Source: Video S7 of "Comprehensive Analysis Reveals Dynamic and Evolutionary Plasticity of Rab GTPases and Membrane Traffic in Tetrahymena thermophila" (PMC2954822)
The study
Rabs are small GTPases that control traffic between membrane compartments. The authors catalogue the Rabs of Tetrahymena, compare them with those of other organisms, and tag most of them with GFP to see where each is found in living cells.

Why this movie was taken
It is part of the localization survey. The cell expresses TtRab6B fused to monomeric GFP (green, the only channel) from a cadmium-inducible promoter. By sequence, TtRab6B belongs to a Rab group associated in other organisms with retrograde Golgi traffic. In the general protocol, cells are grown, induced for about 2 h at the lowest cadmium level giving a discernible pattern, immobilized in a polymer solution or gel and imaged live at room temperature, usually by spinning disk confocal; the exact set-up for this movie is not stated. Single panel, 2 frames per second, played at 4× speed; the file has 100 frames. No clock, scale bar or orientation label; Tetrahymena cells are about 50 µm long.

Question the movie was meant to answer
Where in the cell is GFP-tagged TtRab6B found, and how do the labelled structures behave over time?

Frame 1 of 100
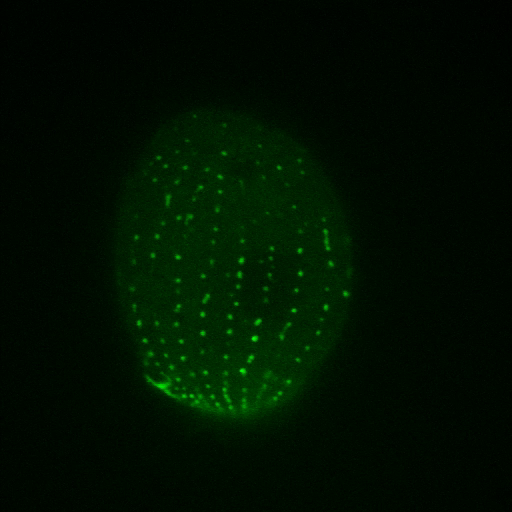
Rab GTPases cycle between a GTP-bound form on membranes and a GDP-bound form that can be extracted into the cytosol, and on membranes they recruit the motors and tethers that direct traffic. In other eukaryotes, Rab6 relatives act at the Golgi and in its retrograde carriers. A *Tetrahymena* cell has no single central Golgi. Previous work describes many small stacks scattered under the cortex, close to the longitudinal rows of basal bodies that bear the cilia. The movie asks which compartment TtRab6B marks, and whether it is anchored or mobile.

In this living cell, GFP-TtRab6B sits on many discrete puncta in roughly parallel lines along the cell's long axis, as expected if they follow the ciliary rows. This fits dispersed cortical Golgi, though without a Golgi or basal-body marker that is an inference. A few elements are elongated or joined into short chains, possibly tubules or neighbouring puncta. The weak, diffuse signal is probably cytosolic GFP-Rab. Toward one pole the rows converge and puncta crowd together, beside a bright, branched structure at the cell edge. This could be membrane near the oral apparatus, or near the contractile vacuole or cytoproct if this pole is posterior. Whether any of these structures move cannot be told from one frame.

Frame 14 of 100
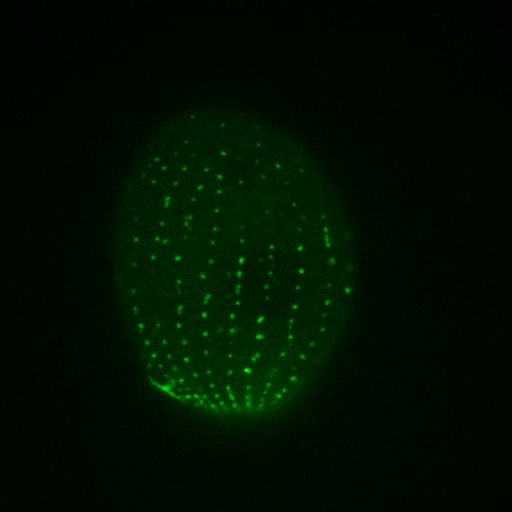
Most TtRab6B compartments hold their stations along the rows over these roughly 6.5 seconds, which favours membranes tethered to the cortex over freely diffusing vesicles. The puncta shift slightly together as the immobilized cell turns a little, but neighbours keep their spacing, as dispersed Golgi stacks anchored near basal bodies would. Individual Rab molecules could still be exchanging with the cytosolic pool, since steady brightness does not report turnover.

A minority of labelled membrane is mobile. In the half of the cell away from the crowded pole, one body as bright as its neighbours leaves its place about 2 seconds in and moves obliquely about 4 µm (if the cell is 50 µm long), with one brief backward step. By 6 seconds it lies beside a fixed punctum of the next row. It is probably a vesicle or small compartment moved along a cytoskeletal track, with pauses and a reversal, at just under 1 µm/s on average.

On the flank opposite the branched structure, an oblique link between two puncta is replaced by a thinner strand running more along the row. Beside another row, a fine thread attached to a punctum extends within the first second and then persists, fluctuating in length. These are probably tubules extending from, or passing between, fixed compartments. The branched structure at the pole keeps its form, so its identity remains open.

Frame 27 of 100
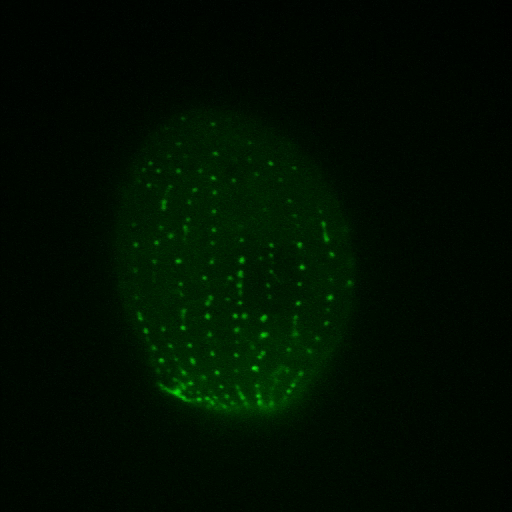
One TtRab6B carrier now makes a long directed run, probably as a vesicle or short tubule carried by motors on a microtubule. About 2.5 seconds in, a thin extension rises from a bright punctum; half a second later a body lies against it, and by 3.5 seconds that body is free. This suggests that it budded there. It then travels steadily between two rows, away from the crowded pole, and ends beside a stationary punctum. It covers about 6 µm in 3 seconds, or roughly 2 µm/s if the cell is 50 µm long, too straight and steady for diffusion. A fainter body enters the same path behind it in the last second, so the path may be a shared track.

The mobile body seen earlier rests beside its punctum for about 2 seconds, then runs about 4 µm away from the crowded pole in 2.5 seconds and comes most of the way back. Movement is therefore possible in both directions, and contact with a compartment need not end in fusion.

In the central row, beside the carrier's path, a curved strand and then a continuous link briefly join puncta that are separate again by the end. This supports transient tubules between anchored compartments. The fine thread noted earlier persists, so some tubules are longer-lived.

The branched polar structure shifts together with nearby puncta as the cell turns slightly, which suggests that it too is attached to the cortex.

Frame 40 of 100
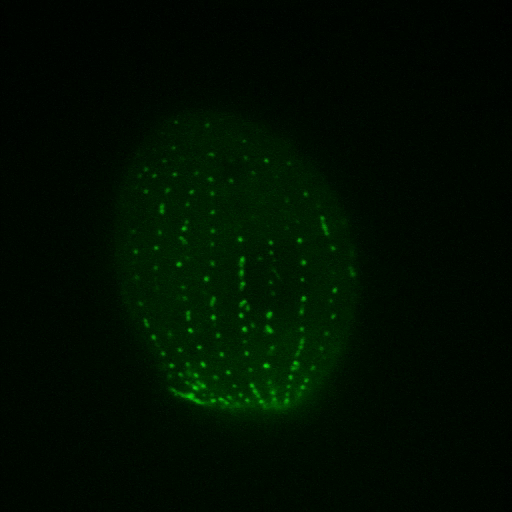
TtRab6B membrane is handed from one ciliary row to the next here, so traffic is not confined to lanes along each row. The carrier from the previous interval moves on within half a second and by 1 second is indistinguishable from the next punctum of the central row, which then stretches sideways. At 2 seconds a beaded, curved strand roughly 5 µm long (if the cell is 50 µm) leaves that punctum. Half a second later the strand has let go and touches a punctum of the neighbouring row, and by 3.5 seconds it has shortened into it. This looks like membrane released by one compartment and taken up by another, probably along a microtubule. In *Tetrahymena*, transverse microtubules reach toward the adjacent row (PMC4719566), but no track is labelled here, and fusion is not resolved.

Other carriers are active. A small one runs along the central row away from the crowded pole at nearly 3 µm/s until it meets the row's last punctum, which lengthens briefly. The fainter body on the first carrier's path turns back. Near the end two more follow that path, one behind the other, again away from the crowded pole.

Near that pole, a faint looped network gives way to a beaded line along a row, and an arm of the branched structure comes to look like separate elements; the turning cell could contribute to both. Most puncta keep their spacing.

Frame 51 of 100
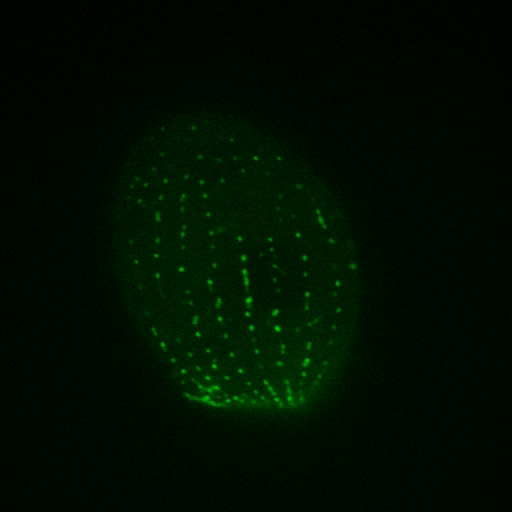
TtRab6B carriers keep using one path beside the central row while another compartment holds out a lasting tubule. The two carriers already on that path continue away from the crowded pole, at roughly 3 µm/s (if the cell is 50 µm). The first has just reached a punctum of the central row and the second joins the same punctum about 1.5 seconds in. The punctum changes shape after each arrival, which suggests that it receives membrane, though fusion is not resolved.

On the flank away from the branched structure, a short element appears beside an outer row within about 1 second. By 3.5 seconds it is a strand roughly 3 µm long reaching obliquely out of the row, and it is still present at the end. It is probably a tubule pulled out by motors or by microtubule growth and then held; its persistence argues against a fast carrier blurred by the exposure.

In that same row, the beaded line breaks into separate puncta over about 2.5 seconds, so it was a brief alignment or linkage rather than a lasting reorganization. Beside the branched structure, several formerly distinct puncta become linked into a forked strand, suggesting that tubules join compartments there too, although the turning cell may also be bringing existing membrane into focus. Elsewhere, puncta keep their spacing, consistent with cortical anchoring.

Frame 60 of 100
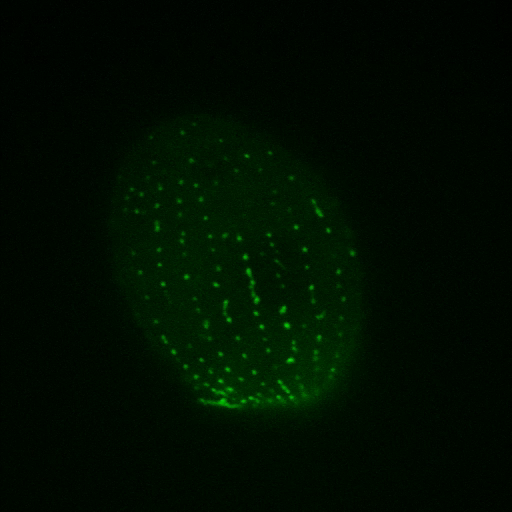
TtRab6B tubules are being remodelled while the compartments they contact stay in place. The oblique strand beside the outer row first swings to a steeper angle, thins and lengthens, to more than 3 µm (if the cell is 50 µm) by about 2 seconds, dimming as it does so. Over the last 1.5 seconds it shortens and bends into a compact hook that is bright again. Because the label returns as the strand contracts, stretching followed by recoil explains this better than loss of membrane; probably one end lost its hold on a motor or microtubule, although tilting through the focal plane could add to the dimming.

In the central row, a thin continuous link appears about 3 seconds in between puncta that were only partly joined, and is beaded again by the end. In the adjacent row, a short element lengthens and curves toward the next punctum. Links along a row thus form and change within seconds, but whether they carry cargo or join lumens is not resolved. Meanwhile no carrier uses the path beside the central row, so that traffic comes in bursts.

Beside the branched polar structure, the forked strand becomes a shorter segment and a separate punctum. The whole cortex is still turning, so that change, and the branched structure's more linear outline, may partly reflect viewing angle.

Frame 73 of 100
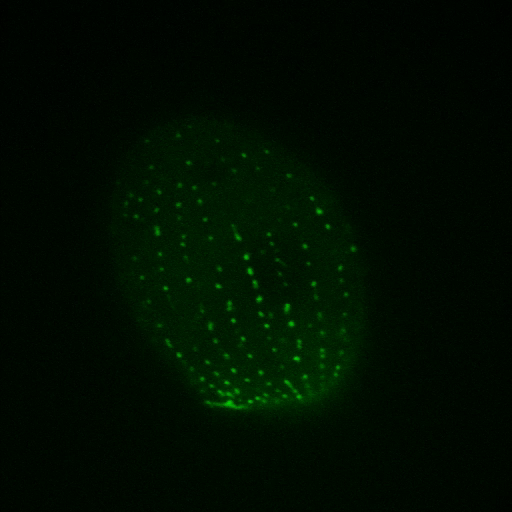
TtRab6B membranes mostly resolve from linked chains back into separate compartments here, and carrier traffic beside the central row resumes. In the central row, two puncta form one thick, elongated body after about 1 second, then separate into a regular line of dots by about 3.5 seconds. In the adjacent row, the curved element loses contact with the next punctum within a second and becomes compact. A long-lived elongated element near the far flank also resolves into two puncta. Retraction or severing of tubules could do this, but end-on viewing or limited resolution could hide thin remaining connections.

At the end of the central row, a round punctum first sends a short link toward its neighbour, about 3.5 seconds in, and from about 5 seconds is drawn out the opposite way, away from the crowded pole; it stays so. It is probably a tubule pulled along the row's axis. At about 4 seconds a small body leaves the side of a nearby punctum, moves out 1–2 µm and comes back by 6 seconds, a short excursion rather than delivery. By then small carriers are again running away from the crowded pole on the path used earlier, at about 2–3 µm/s (if the cell is 50 µm).

The earlier hook shortens and swings into line with its row over about 3 seconds, then fades, consistent with recoil followed by loss of focus or onward movement. Elsewhere, fine threads persist, so tubule lifetimes vary widely.

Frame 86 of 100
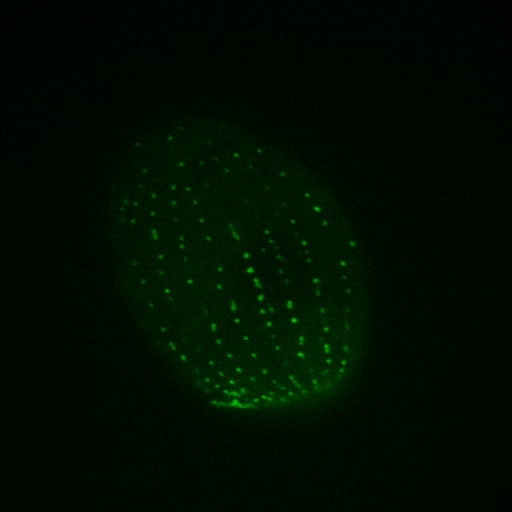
TtRab6B carriers keep arriving along the path beside the central row while the compartments hold their places. As the cell rotates a few degrees, the rows, the polar structure and the puncta crowded beside it swing round almost as one rigid pattern, as cortical attachment predicts. Against it, one carrier runs away from the crowded pole at about 3 µm/s (if the cell is 50 µm) and about 2 seconds in meets a central-row punctum, which for half a second bears a tail. Another enters the path at 3 seconds and stops beside the same punctum at 4; it waits there about 2 seconds and begins to move back in the last half second. Repeated use of one path suggests a fixed track. Longitudinal microtubule bands lie beside each *Tetrahymena* ciliary row (PMC6813674) and are a likely candidate, though none is labelled here.

The element drawn out at the end of the central row stays extended throughout, so it has now lasted about 8 seconds. It is probably a tubule held at both ends, perhaps by a microtubule-bound motor or another tether. By contrast, puncta in a row on one flank are joined by a fine strand about 2 seconds in, and are separate again a second later. In the row next to the central one, the fine oblique thread fluctuates in length but is still there at the end. The rod near the crowded pole shortens and dims, through retraction or tilt out of focus.

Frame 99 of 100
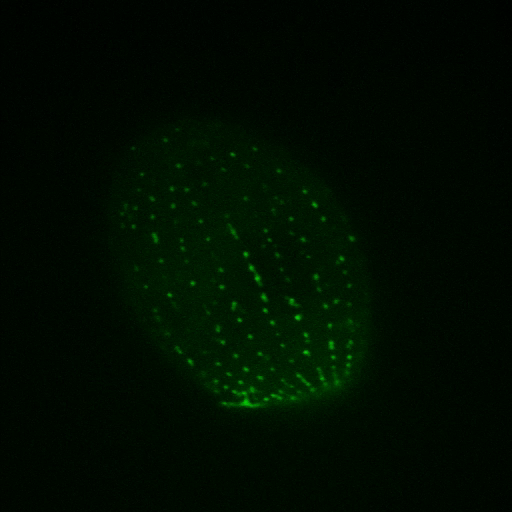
TtRab6B carriers reverse, dock and set out between rows, while the compartments hold their order. The carrier that had waited beside the central row runs back toward the crowded pole for 1 second, turns, and returns at nearly 3 µm/s (if the cell is 50 µm), becoming indistinguishable from its punctum at 3 seconds. Such a quick reversal on one path suggests opposing motors, or microtubules of both polarities. Half a second later a link reaches from that punctum to the next one, away from the crowded pole; soon it is gone, leaving a short sideways spur. The delivered membrane may have fed this tubule, but fusion is not resolved. Elsewhere in the row a strand joins puncta about 1 second in, is beaded again a second later, and by the end another stretch is nearly continuous.

In the last 2 seconds another small carrier crosses between two outer rows, over 3 µm, and comes to rest against a punctum. In a neighbouring row, a compact compartment becomes oblique only at the end. The drawn-out element has now lasted about 14 seconds, so some tubules are stably held, while the fine oblique thread shortens to a stub.

Near the pole, several parallel rods sharpen as the cell turns, so the dimming noted there earlier was probably loss of focus. The branched structure now shows a stem reaching nearby puncta, a new connection or a new view. TtRab6B thus marks mostly anchored cortical compartments joined by mobile carriers and tubules, consistent with dispersed Golgi but not proof without a Golgi marker.

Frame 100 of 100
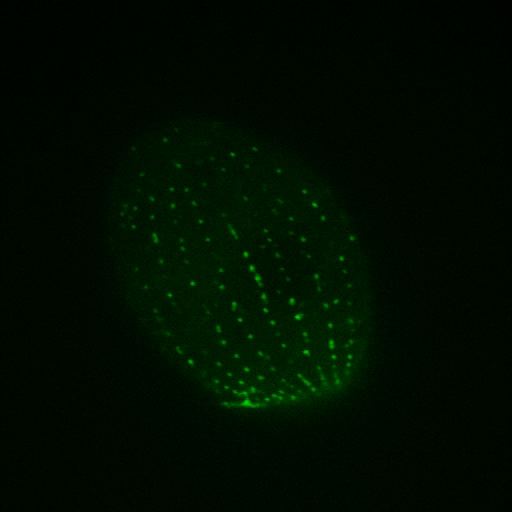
TtRab6B compartments stay in place over this last half second, while a small body appears to leave one of them. In the row neighbouring the central one, the compartment that had just turned oblique is compact and round again, and a small separate body now lies about 2.4 µm away (if the cell is 50 µm), close to the line of the former oblique tip and toward the central row. A carrier released from the compartment, or one passing over it at 2–3 µm/s, would explain both frames better than a tubule that simply sprang back; two frames cannot separate release from passage. The central row's nearly continuous stretch is slightly more beaded but still closely linked, and the drawn-out element at its end is unchanged, so brief and long-lived extensions coexist in the same cortex.

The polar structure keeps its stem toward nearby puncta, so that link is not a single-frame artefact, although the structure's identity is still unresolved. The movie thus answers where TtRab6B sits, mostly on anchored cortical puncta in rows, and shows carriers and tubules passing between them within seconds. It does not show what cargo they carry or which way it is sorted, so a retrograde Golgi role rests on sequence and on work in other organisms.

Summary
GFP-TtRab6B, a GTPase that cycles between cytosol and membranes, marks many small compartments in longitudinal rows in this *Tetrahymena* cell, probably cortical Golgi stacks near the ciliary rows. Eight or nine rows show on the visible face, in keeping with the 18–21 ciliary rows of a whole cell (PMC4719566). The weak diffuse signal is probably the cytosolic pool. Over 49.5 seconds the cell turns by nearly 30°, yet about nine in ten puncta keep their place in the pattern to within 0.8 µm (if the cell is 50 µm long), so most labelled membrane is probably tethered to the cortex.

Smaller membranes move among these stations. One path beside the central row carries repeated runs in bursts (about 10–21 s and 34–45.5 s), at about 2–3 µm/s; most go away from the crowded pole, though some reverse. At about 14–16.5 s a carrier joins a central-row punctum, which then sends a strand across to a punctum of the next row. Another body shuttles back and forth between two rows for most of the first 20 s. An oblique strand beside an outer row appears at about 20.5 s, stretches, and recoils into a hook by 29.5 s. Links in the central row form and break repeatedly, but from about 34.5 s the element at that row's end stays extended. Motor-driven movement along microtubules is the likeliest cause, although neither microtubules nor motors are labelled.

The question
The movie partly answers the question. It clearly shows where TtRab6B is found: mostly on discrete puncta in longitudinal rows, with extra label on a branched polar structure (frames 1, 27, 60, 86 and 100). It also shows how they behave: most puncta keep their order while the cell turns, and carriers and tubules pass between them within seconds (carriers in frames 4–43 and 69–100; tubules throughout).

Some apparent changes may come from membrane tilting through the focal plane. Without markers, Golgi identity is an inference, and other organelles, such as mitochondria, also line the ciliary rows (PMC12153319). Cargo, fusion and retrograde function are not shown, and overexpression could alter the pattern.

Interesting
1. Carriers repeatedly follow one path, about 1 µm to one side of the central row, and most end at the same few puncta. I am confident of the repeated use, less of the cause. Longitudinal microtubule bands lie beside each ciliary row (PMC6813674) and could be the track. Two-colour imaging with labelled microtubules, with and without nocodazole, would test this.

2. Extensions differ greatly in lifetime: some links last about a second, while the central row's drawn-out element lasts at least 14 s. Stable ones may be tethered at both ends. Photobleaching one punctum of a linked pair, or one that has just received a carrier, would show whether membrane protein passes between them.

3. The branched polar structure persists throughout. An arm present at the start comes to look separate by about 16.5 s, and a stem toward nearby puncta is seen again at the end; the turning cell may account for part of this. It could be membrane serving the oral apparatus, contractile vacuole or cytoproct. Markers for each organelle, or correlative electron microscopy, would decide.

4. Puncta crowd, and some become rods, where rows converge. Compartment number may follow basal-body density, but cell curvature also compresses spacing. Counting puncta per centrin-labelled basal body in three dimensions would test this.

